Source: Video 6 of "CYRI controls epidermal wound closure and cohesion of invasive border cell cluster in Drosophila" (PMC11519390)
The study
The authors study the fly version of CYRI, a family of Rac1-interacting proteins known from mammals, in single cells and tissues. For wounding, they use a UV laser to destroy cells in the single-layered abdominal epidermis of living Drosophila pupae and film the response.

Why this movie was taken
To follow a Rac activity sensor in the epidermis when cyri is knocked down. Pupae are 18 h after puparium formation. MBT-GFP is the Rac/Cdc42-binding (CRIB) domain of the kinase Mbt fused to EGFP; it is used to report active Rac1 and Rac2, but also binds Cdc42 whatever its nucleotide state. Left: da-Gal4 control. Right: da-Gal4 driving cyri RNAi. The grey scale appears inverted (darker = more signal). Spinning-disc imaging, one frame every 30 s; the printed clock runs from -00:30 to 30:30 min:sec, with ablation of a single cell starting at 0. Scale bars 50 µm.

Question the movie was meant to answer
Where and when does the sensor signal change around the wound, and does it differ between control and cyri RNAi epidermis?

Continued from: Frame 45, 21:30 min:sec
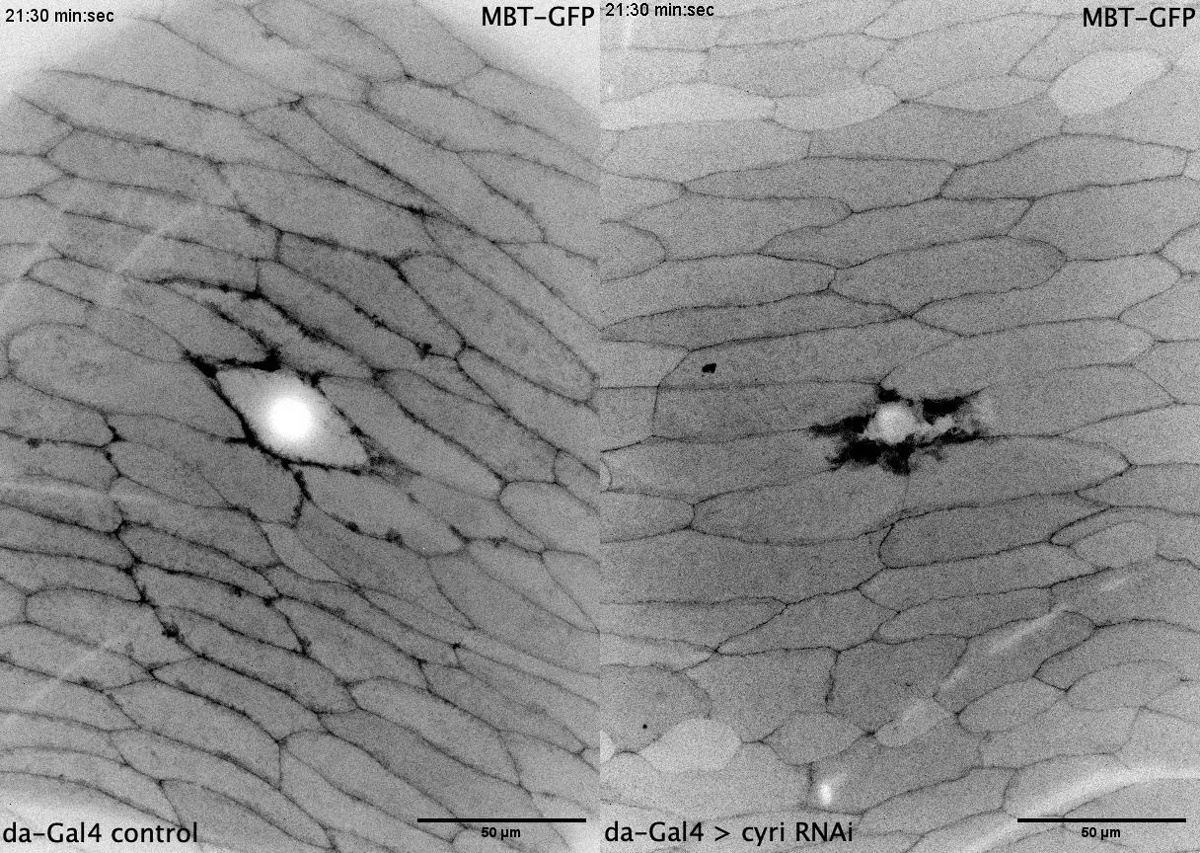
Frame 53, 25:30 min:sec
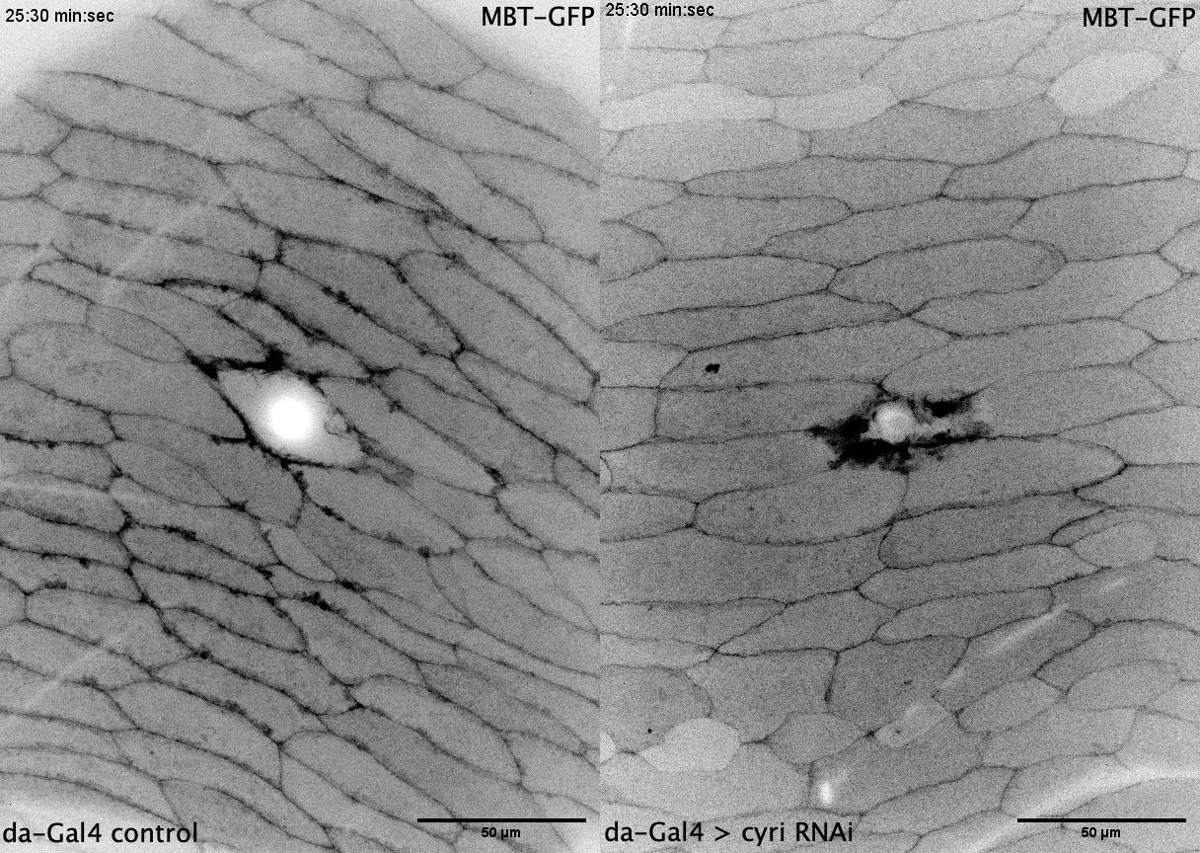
The control neighbours make little headway at the wound. A small rounded lobe outlined by MBT-GFP, first faint at about 21:30 to 22:00 beside the upper right neighbour, becomes distinct within the gap. It may be a lamellipodium-like sheet built by Rac-driven branched actin, although a bleb or membrane fold is possible. The right tip barely advances, and the rim thins along the upper left edge while its corner stays dense; total sensor at the wound has begun to fall.

Farther out, the control cells keep switching sites: the end border below the wound loses its fringe and the compact spot above right disperses, while clusters build along long sides below and at a cell end to the right. Summed over the field, border recruitment rises. This again fits brief, local Rac activity.

In the knockdown, the lower mass persists as the upper right patch shrinks, perhaps as some protrusions retract or finish spreading, and total sensor at the wound hardly changes. Pale areas remain, so coverage is incomplete. Borders one and two rows out now recover sensor, below and to either side of the wound, including an end border several cells to the right. The knockdown's outer response may therefore be late rather than absent; borders far below stay quiet.

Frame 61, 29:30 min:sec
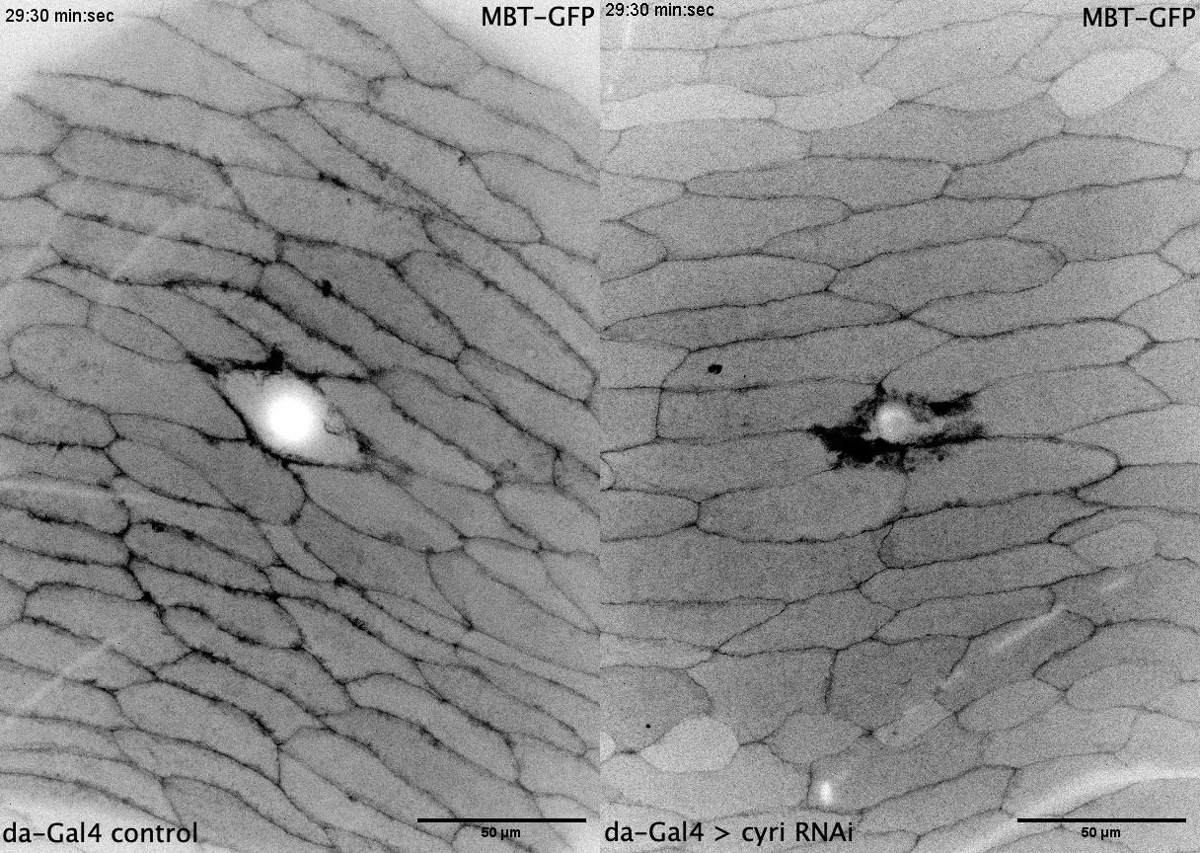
The control neighbours have nearly stalled at the wound: its outline and right tip barely move, although MBT-GFP stays dense at the upper left corner and along the lower left edge. Local sensor recruitment therefore does not ensure steady advance. The very pale disc over the burn site is about 20 µm wide and fills the gap's width, so the margin may be held up by what lies there. The small lobe has also held almost still, so a bleb, fold or cell remnant now seems at least as likely as a lamellipodium.

Farther out, control cells keep switching sites. Clusters below the wound and at the cell end to the right disperse, while others build above it and along cell sides and ends to the lower left. A junction spot to the right rises and fades within this interval, supporting minutes-long, local Rac activity, with folding still possible.

In the knockdown, neighbours compact the lower mass, and the remaining gap is little more than the 10 µm clearing over the scar. Second-row cells below now respond: their shared borders thicken and grow small clumps from about 26:30, and the end border to the right stays strong. Round sensor-rich bodies about 2 µm wide also stand out in the cells beneath the mass. They may be macropinosomes, which mammalian CYRI helps regulate (PMC8236918, PMC10212538), or engulfed debris.

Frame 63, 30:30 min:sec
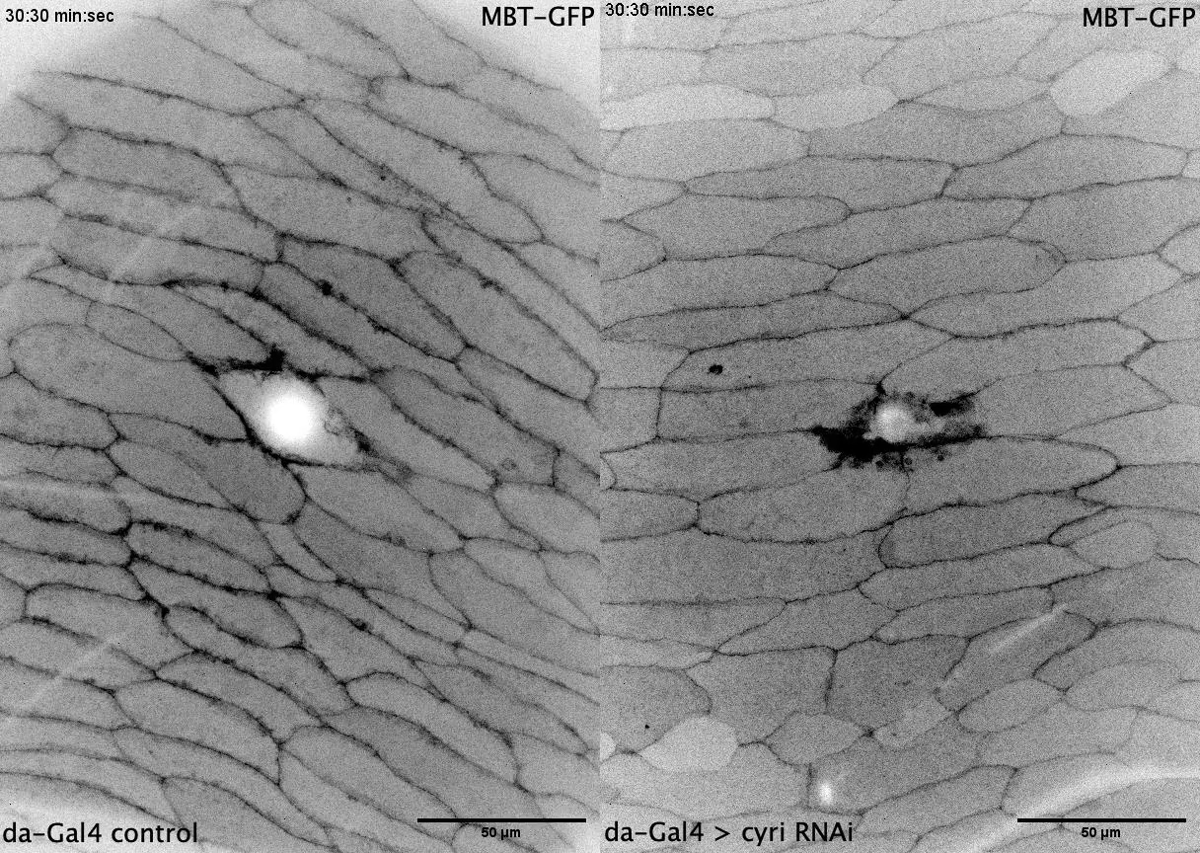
Neither wound visibly closes further in this last minute, so the neighbours keep MBT-GFP recruited without a detectable advance. In the control, the corner clump and lower left rim stay dense, and the lobe holds still. In the knockdown, the lower mass persists around the pale clearing over the scar, with the round bodies still beneath it. Such static deposits could mark sustained Rac activity, but also piled-up membrane or bound Cdc42.

Away from the wound, control cells are still switching sites: a streak cluster several rows above the gap disperses while a smaller one builds on a long border to its right. Knockdown cells keep the thickened borders one and two rows from the wound, while those far below stay quiet.

Overall, both epidermises recruit sensor to the wound within minutes and keep it there, but the control's total falls slightly after about 20 min while the knockdown's keeps rising to about 1.8 times as much. Widespread, flickering distant recruitment is a control feature; the knockdown shows a weaker, nearer and later one. This pair therefore suggests a denser, longer wound-edge response without CYRI, not a wider one. The control's pale disc over the burn is about twice as wide as the knockdown's, so unequal damage could contribute to these differences.

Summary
The pupal abdominal epidermis repairs itself when the neighbours of a dead cell extend over it. Active Rac can drive this by promoting branched actin through WAVE and Arp2/3. CYRI normally restrains that pathway in mammalian cells (PMC10212538). Before wounding (-00:30), MBT-GFP lies mainly along cell borders.

The targeted cells lose soluble sensor within about two to four minutes, the control over a minute later, and borders across both sheets briefly weaken. Neighbours accumulate MBT-GFP at the wound edge from about 02:30 in the knockdown and 04:00 in the control, and both margins are clearly enriched by 06:30. In the knockdown, sensor-rich teeth halve the gap between 04:00 and 06:30, nearly divide it by 13:30, then merge into dense patches. The control margin also stays enriched, but its gap shortens slowly, mostly from one end. Control cells several rows away form streaks from 05:00 and fringed borders by about 11:00; these shift between sites while total border signal climbs to the end. Knockdown borders one and two rows out strengthen only from about 22:00. The gap falls from about 1,100 to 80 µm² in the knockdown and to 570 µm² in the control.

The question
The movie answers this partly. Where and when is clear: both epidermises recruit sensor to the wound margin within minutes and retain it to the end (-00:30 versus 06:30, 13:30 and 30:30). The genotypes look different. Wound-edge sensor is similar at 09:30; the control's then levels off from about 13:30 and falls by roughly 15% after 20:00, while the knockdown's keeps rising to about 1.8 times the control's. It forms a broad, dense mass, against a narrower rim in the control. Other movies of the study point the same way: Abi-GFP, a WAVE-complex marker, is denser around a knockdown wound, and Lifeact-marked actin around a cyri mutant's. CYRI loss could therefore strengthen and prolong the wound-edge response, but this pair gives no sign of a tissue-wide increase, since distant recruitment is stronger in the control. One animal each, unequal damage and timing, uncalibrated intensity, overlapping membranes and Cdc42 binding prevent attributing these differences to Rac or CYRI.

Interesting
1. Control cells far from the wound recruit sensor in brief, shifting patches from about 09:00 to the end (13:30, 25:30); the knockdown shows a weaker rise, near the wound and late (25:30, 30:30). A calcium signal, tension or greater laser damage could cause this; in fly embryos, laser wounds send a calcium wave several cell rows back (PMC3629559). I am confident of the pattern, not of a genotype effect. Test: matched wounds in many animals, with calcium imaging and junction cuts.

2. Both gaps end up largely occupied by a very pale disc over the burn, about 20 µm wide in the control and 10 µm in the knockdown, and then stop closing. A plug or damaged overlying cuticle might block or hide the neighbours. Confidence is high that the disc and gap coincide, low for the cause. Test: vary laser dose in both genotypes and image wounds in three dimensions.

3. Sensor enrichment and wound advance separate: the control margin stays dense while nearly stalled, whereas knockdown teeth advance early. Rac may need suitable actin, adhesion or myosin organisation to produce movement. Confidence is moderate for the separation, low for the cause. Test: image actin and myosin alongside the sensor, and inhibit Arp2/3 or myosin after the rim forms.

4. Round, sensor-rich bodies about 2 µm wide gather in knockdown neighbours beneath the dense mass after about 25:00. They could be macropinosomes or engulfed debris; mammalian CYRI-A acts at forming macropinosomes (PMC8236918). Confidence in their identity is low. Test: add a fluid-phase dye and a Rab5 marker in both genotypes.

